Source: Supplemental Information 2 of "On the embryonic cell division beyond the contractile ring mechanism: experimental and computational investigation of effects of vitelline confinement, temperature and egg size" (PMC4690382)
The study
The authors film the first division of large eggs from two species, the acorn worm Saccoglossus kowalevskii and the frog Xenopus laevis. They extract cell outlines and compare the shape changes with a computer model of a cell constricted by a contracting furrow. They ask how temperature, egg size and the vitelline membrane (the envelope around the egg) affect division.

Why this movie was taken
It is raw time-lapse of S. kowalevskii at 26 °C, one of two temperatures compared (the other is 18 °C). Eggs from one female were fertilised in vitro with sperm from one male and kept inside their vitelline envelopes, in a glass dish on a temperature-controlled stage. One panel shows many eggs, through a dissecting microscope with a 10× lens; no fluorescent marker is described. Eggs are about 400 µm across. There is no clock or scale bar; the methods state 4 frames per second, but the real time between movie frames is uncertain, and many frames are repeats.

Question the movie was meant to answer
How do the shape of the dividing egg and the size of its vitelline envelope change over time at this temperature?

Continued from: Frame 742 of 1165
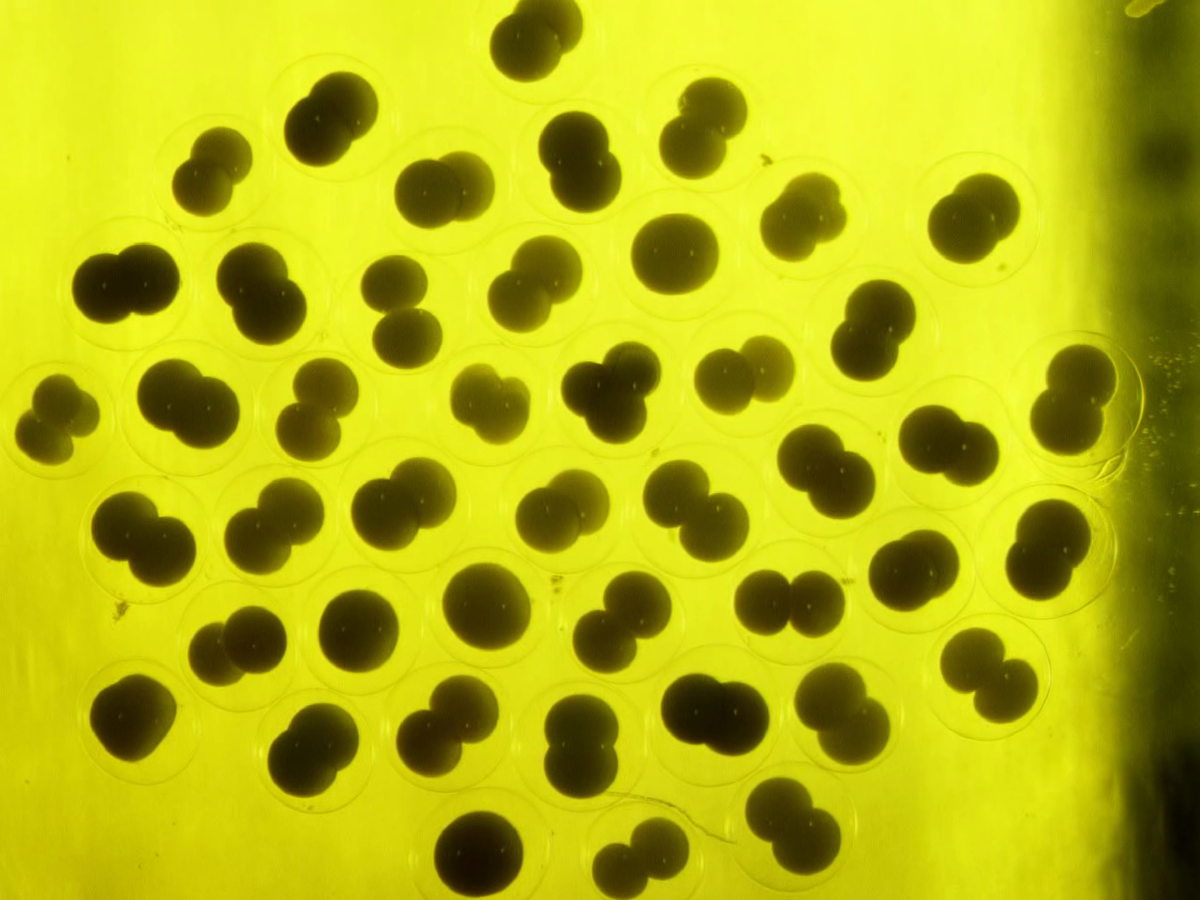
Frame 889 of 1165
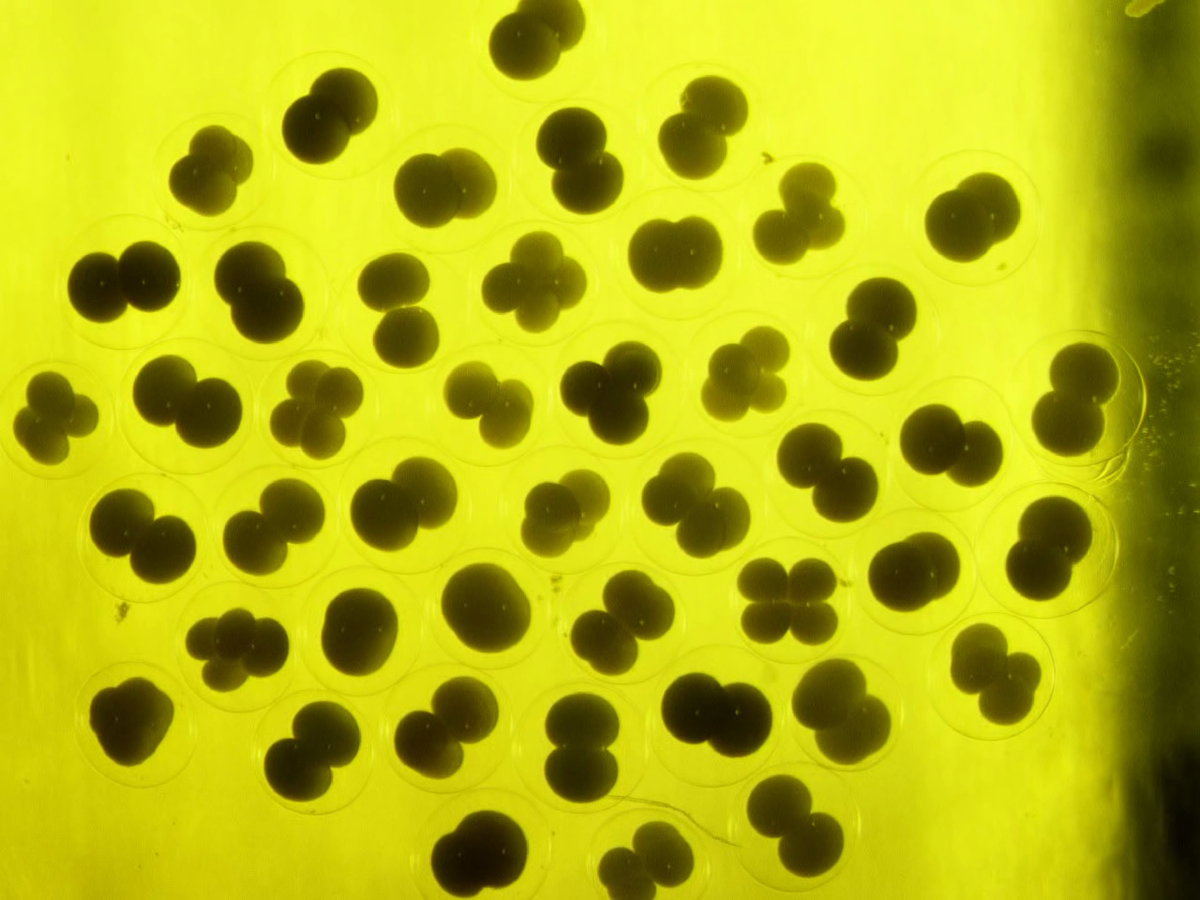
Second cleavage is spreading through the cluster, and sister blastomeres divide almost together. The clearest case is the narrow-waisted pair right of the cluster's centre: both blastomeres elongate, notch at matching levels and pinch into four rounded cells, with the new furrow perpendicular to the first. The shared timing suggests that sisters inherit similar cell-cycle clocks, and the right angle suggests that each spindle turned relative to the first. Several other pale embryos gain three or four lobes, some probably hiding a cell behind others. Many darker pairs remain two-celled, but their blastomeres round up and their waists sharpen, consistent with rising cortical tension before mitosis.

At least two of the four rounded embryos indent again, so their cycles continue. Each notch returns along the line of its first furrow, and the unequal dark embryo regains its smaller lobe on the same side. A retained partition between tightly pressed cells would explain that simply, so my preference for regression is less secure, though a binucleate cell might also refurrow there.

The unfurrowed egg becomes more irregular, from cortical contraction without an organised ring or from deterioration. The dark three-lobed embryo and the envelopes barely change.

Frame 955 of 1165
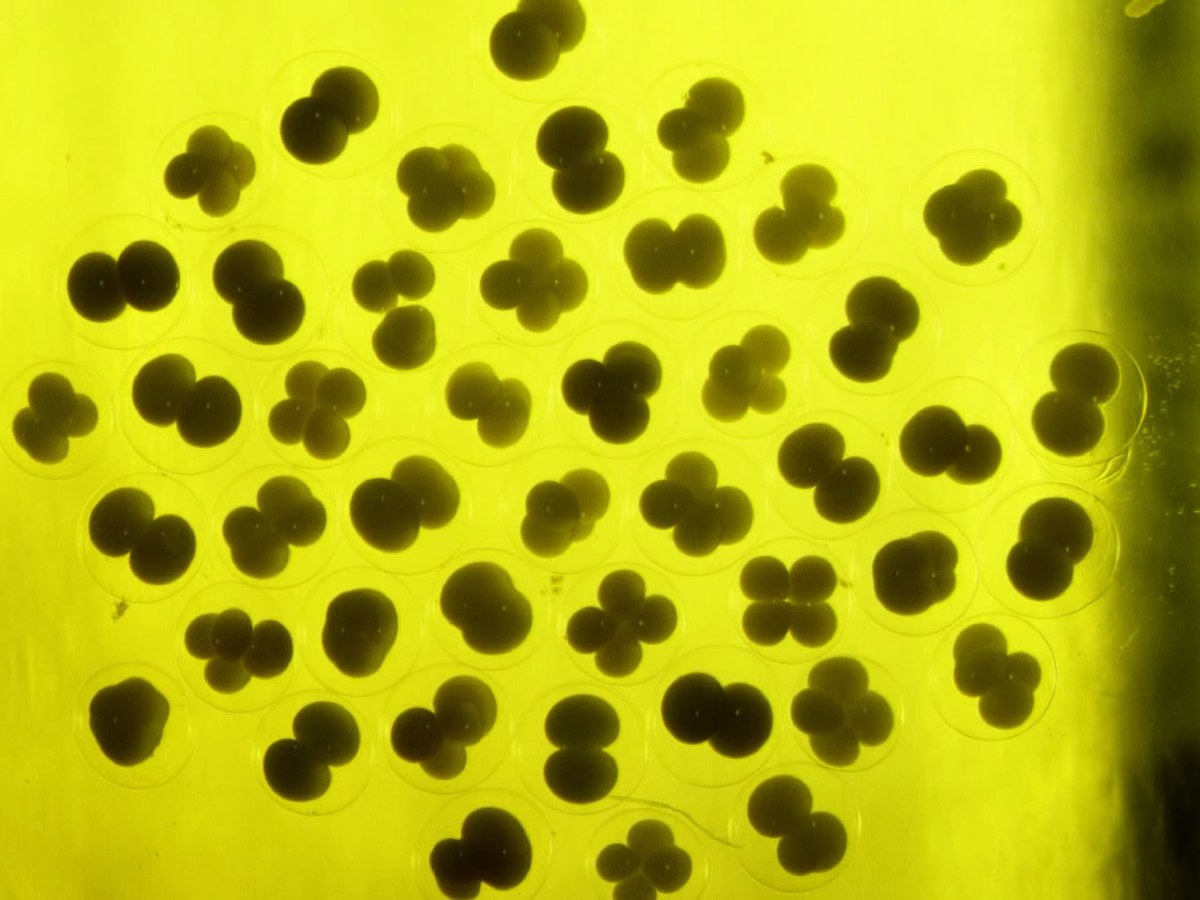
Second cleavage is carrying many more embryos to the four-cell stage. New furrows cut across both blastomeres, and the daughters round up, as in the embryo just below the cluster's centre, which opens from a notched pair into a cross of four cells. Actomyosin rings probably constrict within each blastomere as they did in the zygote, now dividing half the volume.

Sisters are not always synchronous, so my earlier statement that they divide almost together was too broad. In the widely separated pale pair left of centre, the upper blastomere elongates, notches and splits while the lower one only begins to indent. Once separated, each cell probably times its own furrow.

At least three rounded embryos also indent progressively, so their contractile machinery remains active. Their two-lobed outlines fit refurrowing after regression, but re-rounding of tightly pressed cells that are about to divide remains possible. Several dark pairs stay two-celled, and the three-lobed embryo changes little. The irregular unfurrowed egg forms no organised furrow; instead one edge turns rough and frayed, which looks more like surface damage or degeneration than cleavage. The envelopes show no clear size change in this interval.

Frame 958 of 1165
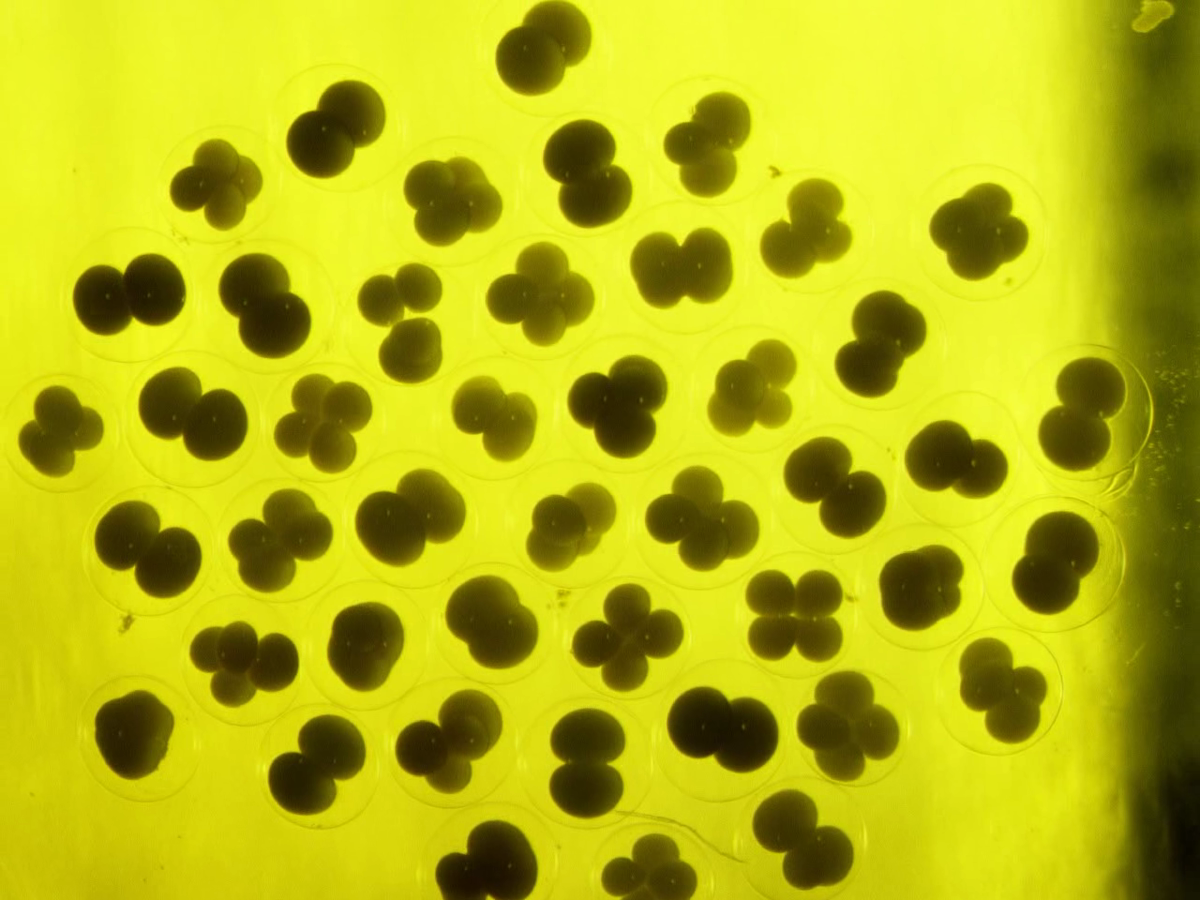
Second cleavage does not visibly advance over these few frames. Four-cell embryos keep the same arrangement of rounded blastomeres, and the late pairs keep their waists. In the widely separated pale pair left of centre, the lower blastomere is at most slightly more indented and has not split. Each picture is held for about eight frames, so this interval contains little more than one fresh view and its stillness says little about how fast these furrows cut.

All the embryos shift together by the same amount, along with their envelopes, nearby debris and the dish margin, so the dish or camera moved rather than the cells. The shift is therefore no test of how firmly sister blastomeres hold together. The refurrowing rounded embryos and the three-lobed embryo are unchanged, the unfurrowed egg keeps its irregular, frayed outline, and the envelopes keep their size and fluid gap.

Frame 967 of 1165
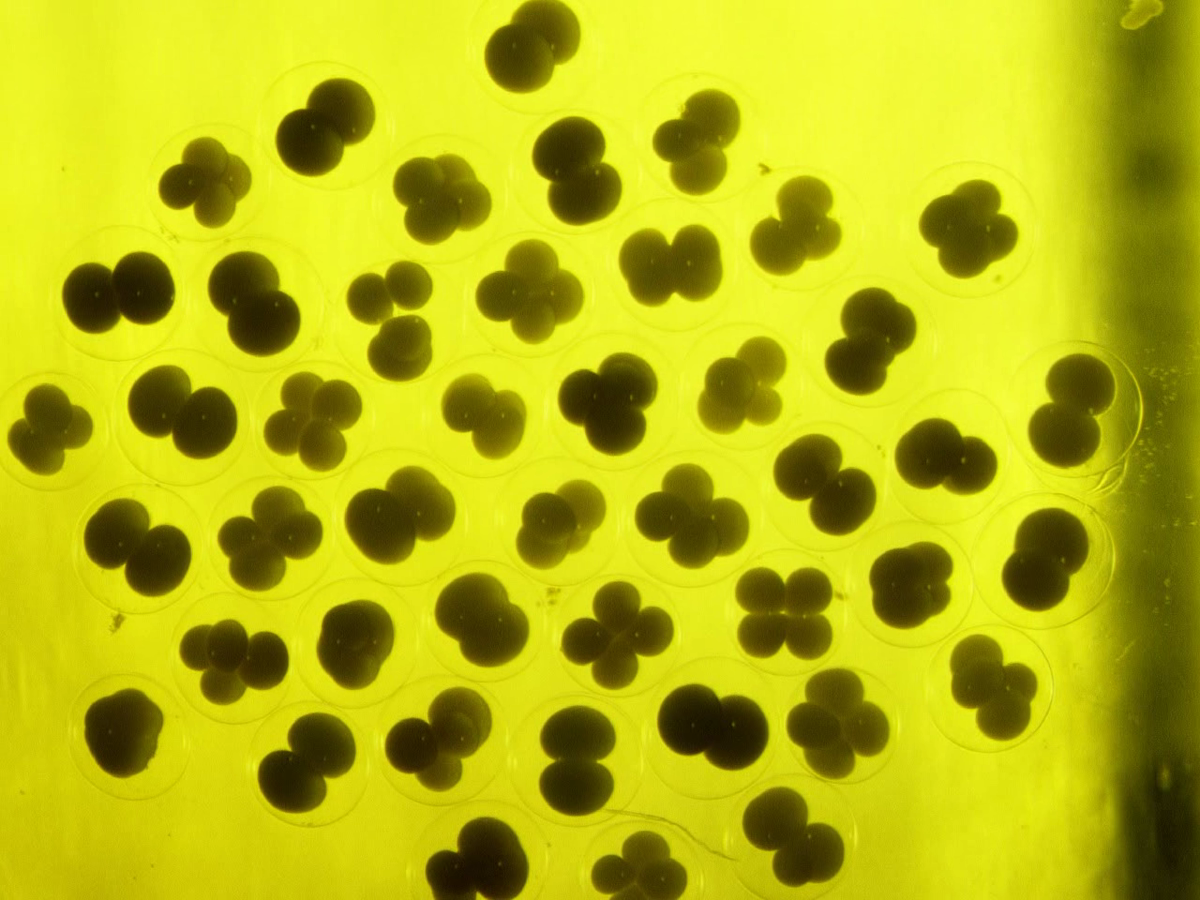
Second cleavage creeps forward in a few lagging cells, while most embryos keep their shape. In the widely separated pale pair left of centre, the lower blastomere's inner curved edge becomes clearer and its outline more uneven, as if two daughters were forming one partly behind the other. Its furrow probably faces toward or away from us, so its side outline may understate how far it has cut, and my judgement of how far this cell lagged its sister is less secure.

The dark three-lobed embryo near the centre does not yet change. The faint inner contour near one lobe's outer edge was already there before this interval, so it is no sign of a new division. An internal edge sharpens in the rounded embryo at lower left of centre, which fits either refurrowing or overlapping cells. The unfurrowed egg keeps its frayed side. Another whole-field shift moves everything together; the envelopes keep their size.

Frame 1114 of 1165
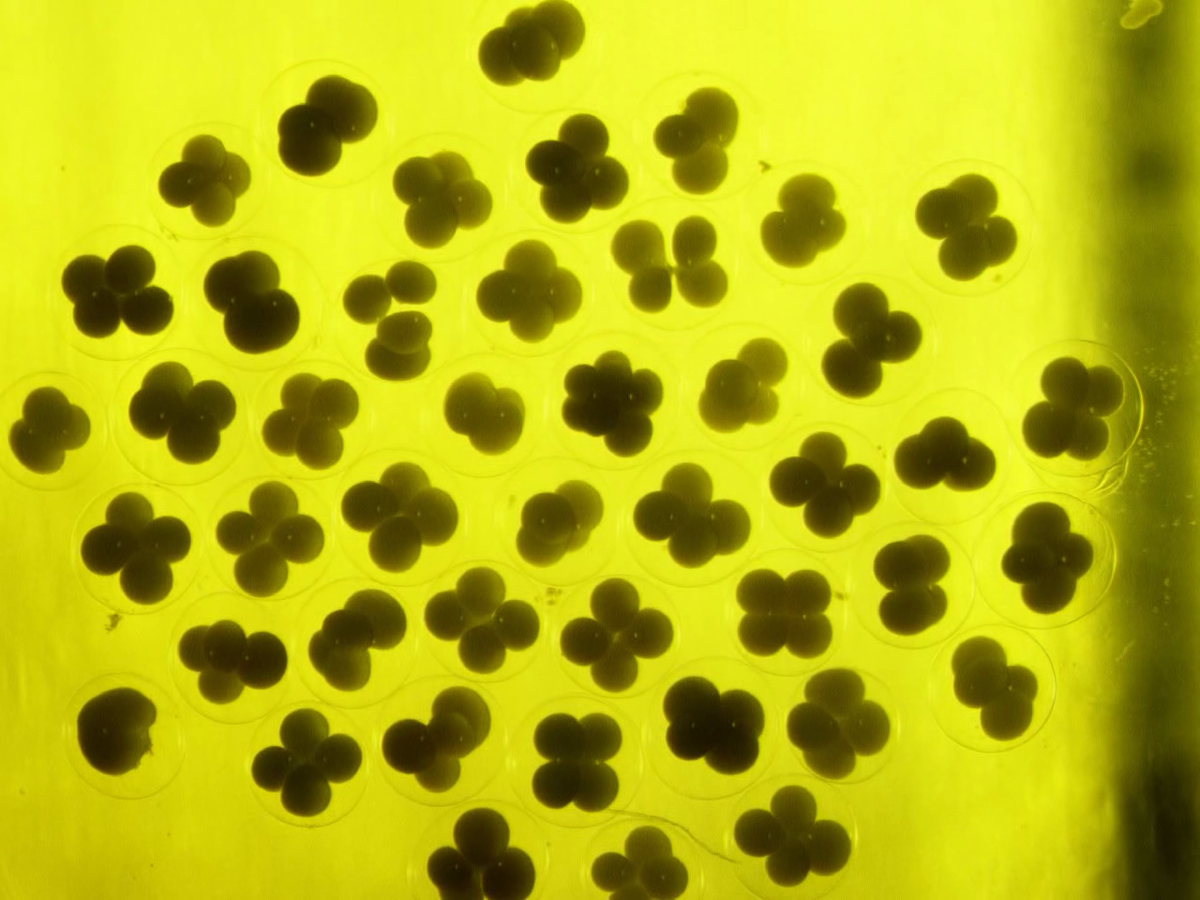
The late embryos are completing second cleavage, so their delay was again mainly in when the furrow began. Most dark two-celled pairs round up, notch and open into four cells, with sister blastomeres usually close in time; a few at the upper left have only started. In the widely separated pale pair, the lower blastomere now shows two overlapping daughters, confirming its hidden division.

The dark three-lobed embryo becomes a rosette of about six lobes. Its lobes seem able to divide, each probably with its own nucleus and centrosomes, which fits an initial three-way division.

All four embryos that had rounded up now open into several lobes. At least three first re-formed two lobes along the old furrow line; one then reaches a clear four-cell cross and another spreads into four well-separated cells. A regressed binucleate cell with two spindles could do this, but two tightly pressed cells that kept their partition explain the repeated furrow line more simply.

A few pale early dividers pack together again, suggesting that adhesion and falling tension recur after each cleavage. The unfurrowed egg's frayed side sinks into a ragged notch with shreds projecting from it, more like degeneration than a furrow. The envelopes show no clear size change in this interval.

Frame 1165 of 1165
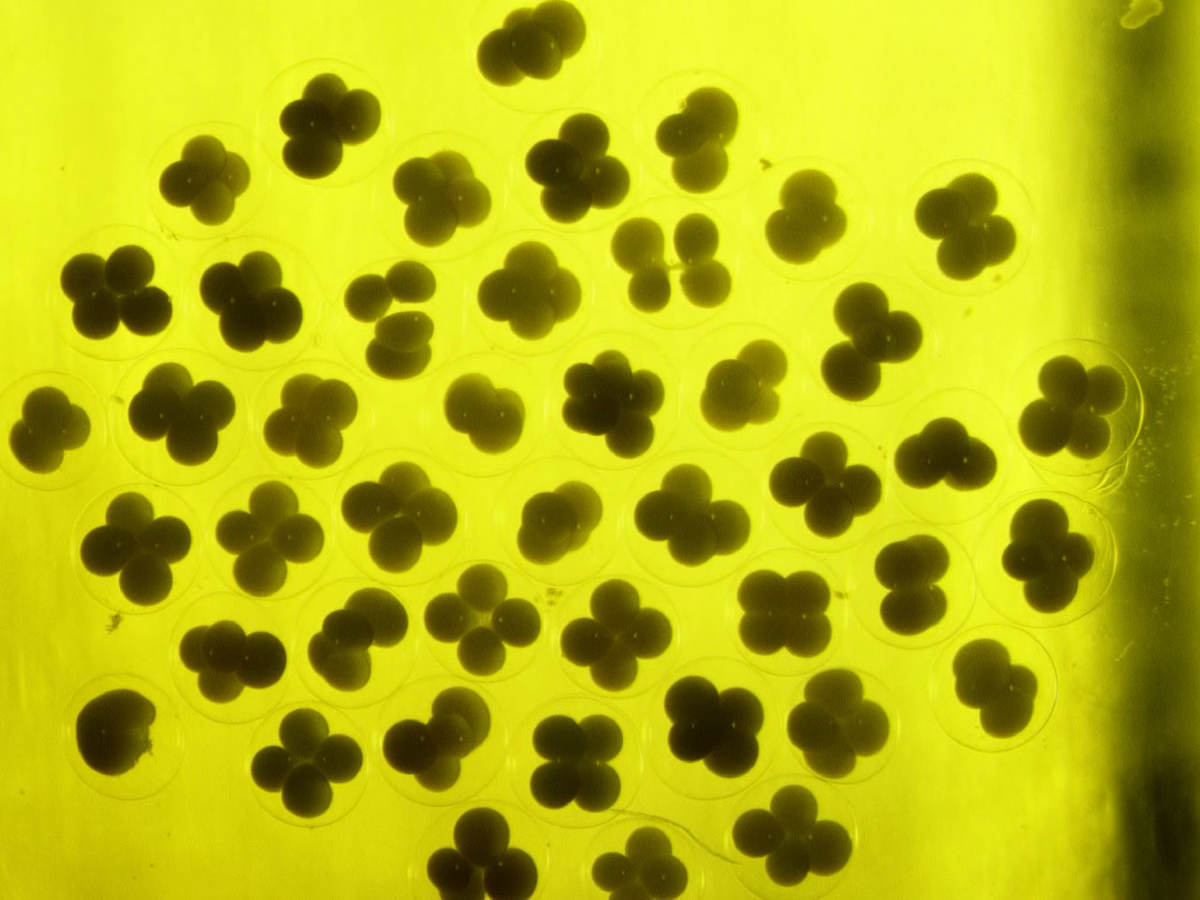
The last dark laggards are reaching the four-cell stage. The two embryos at the upper left go from two blastomeres with shallow indentations to four rounded lobes, at a similar pace and with both sisters in each embryo dividing. Their rings probably constrict as in the leaders, again fitting a delay that lies mainly in when furrowing starts. Across the cluster the order of second cleavage closely follows that of the first (rank correlation about 0.9), as expected if each embryo runs its own clock. Notches also deepen in the dark embryo at the lower right of the cluster, and daughters stand slightly farther apart in the embryo beside the dish margin.

Most others hold their shape. The early pale embryos stay compact and show no clear third cleavage, so they are probably between divisions. The roughly six-lobed rosette persists, and the unfurrowed egg keeps its frayed, ragged notch, which is probably damage.

The envelopes stay round throughout. They no longer change measurably here, but are about 7% wider in diameter than at the start, roughly a fifth more volume, probably from water drawn into the perivitelline space. The embryos thus change shape inside a slowly enlarging space, and weak confinement where cells near the envelope remains possible.

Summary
Each fertilised egg divides inside a raised, fluid-filled envelope. By frames 34–46 the first zygotes indent on one side, probably where an off-centre spindle first triggers actomyosin contraction. The furrow deepens until two rounded lobes form. Most eggs are cleaving by frame 190 and nearly all have furrowed by 301. Between 445 and 592 many blastomere pairs press together and shorten, probably through adhesion and falling cortical tension. Leaders begin second cleavage by 742. It spreads through 889–955, usually at right angles to the first, and the laggards reach four cells by 1165. Late embryos follow much the same sequence, and how long a first furrow takes to deepen does not depend measurably on egg size or onset, so they differ mainly in when they start. One egg divides into three. Another never forms an organised furrow, becomes angular and then frays along one side from about frame 930, probably degenerating. Nuclei, spindles and internal membranes stay hidden. Only frame numbers are given: each picture is held for about eight frames, so 4 frames per second may describe playback, and taken literally it would fit two cleavages into about five minutes, which is implausible.

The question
The movie answers this largely in shape and relative size. The sequence is clear: round (frame 1), notched (46), elongated and two-lobed (190–301), more compact (592), then lobed again (742–1165). Overlapping cells limit outlines in some embryos.

The envelopes stay round but swell. Their median diameter grows by about 3% by frame 301, 5% by 742 and 7% by the end (most between 3 and 9%), fastest early and then levelling off; this is roughly a fifth more enclosed volume. Distances between neighbours grow by about 6% in step, while marks on the dish hold their places until the late whole-field shifts, so a zoom is excluded. Continued water uptake into the perivitelline space is the likely cause, and it should relax rather than increase confinement. Rates and temperature effects need real times and the 18 °C movie.

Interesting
1. Small eggs generally cleave before large ones (rank correlation of size with first furrow 0.5–0.6), and the order is kept at second cleavage (about 0.9). Small eggs are also paler, but opacity alone predicts onset more weakly. Size, yolk content or fertilisation time could set this. The trend is clear, the cause is not. Test: fertilise synchronously and relate furrow onset to measured diameter and opacity.

2. One dark egg forms three lobes at first cleavage and about six later (742, 1165). Polyspermy with a multipolar spindle could cause this. The three-way division is fairly certain, the cause speculative. Test: stain DNA, centrosomes and tubulin, and vary sperm concentration.

3. Four cleaved embryos become smooth and nearly round, with close to the zygote's original silhouette area (742), then open into several lobes by 1114. In at least three the new notch follows the old furrow line, and one restores the same unequal lobes. Tightly pressed cells that kept their partition explain this simply; a regressed, binucleate cell that refurrows is the alternative. I am unsure. Test: image membrane and nuclear markers in three dimensions.

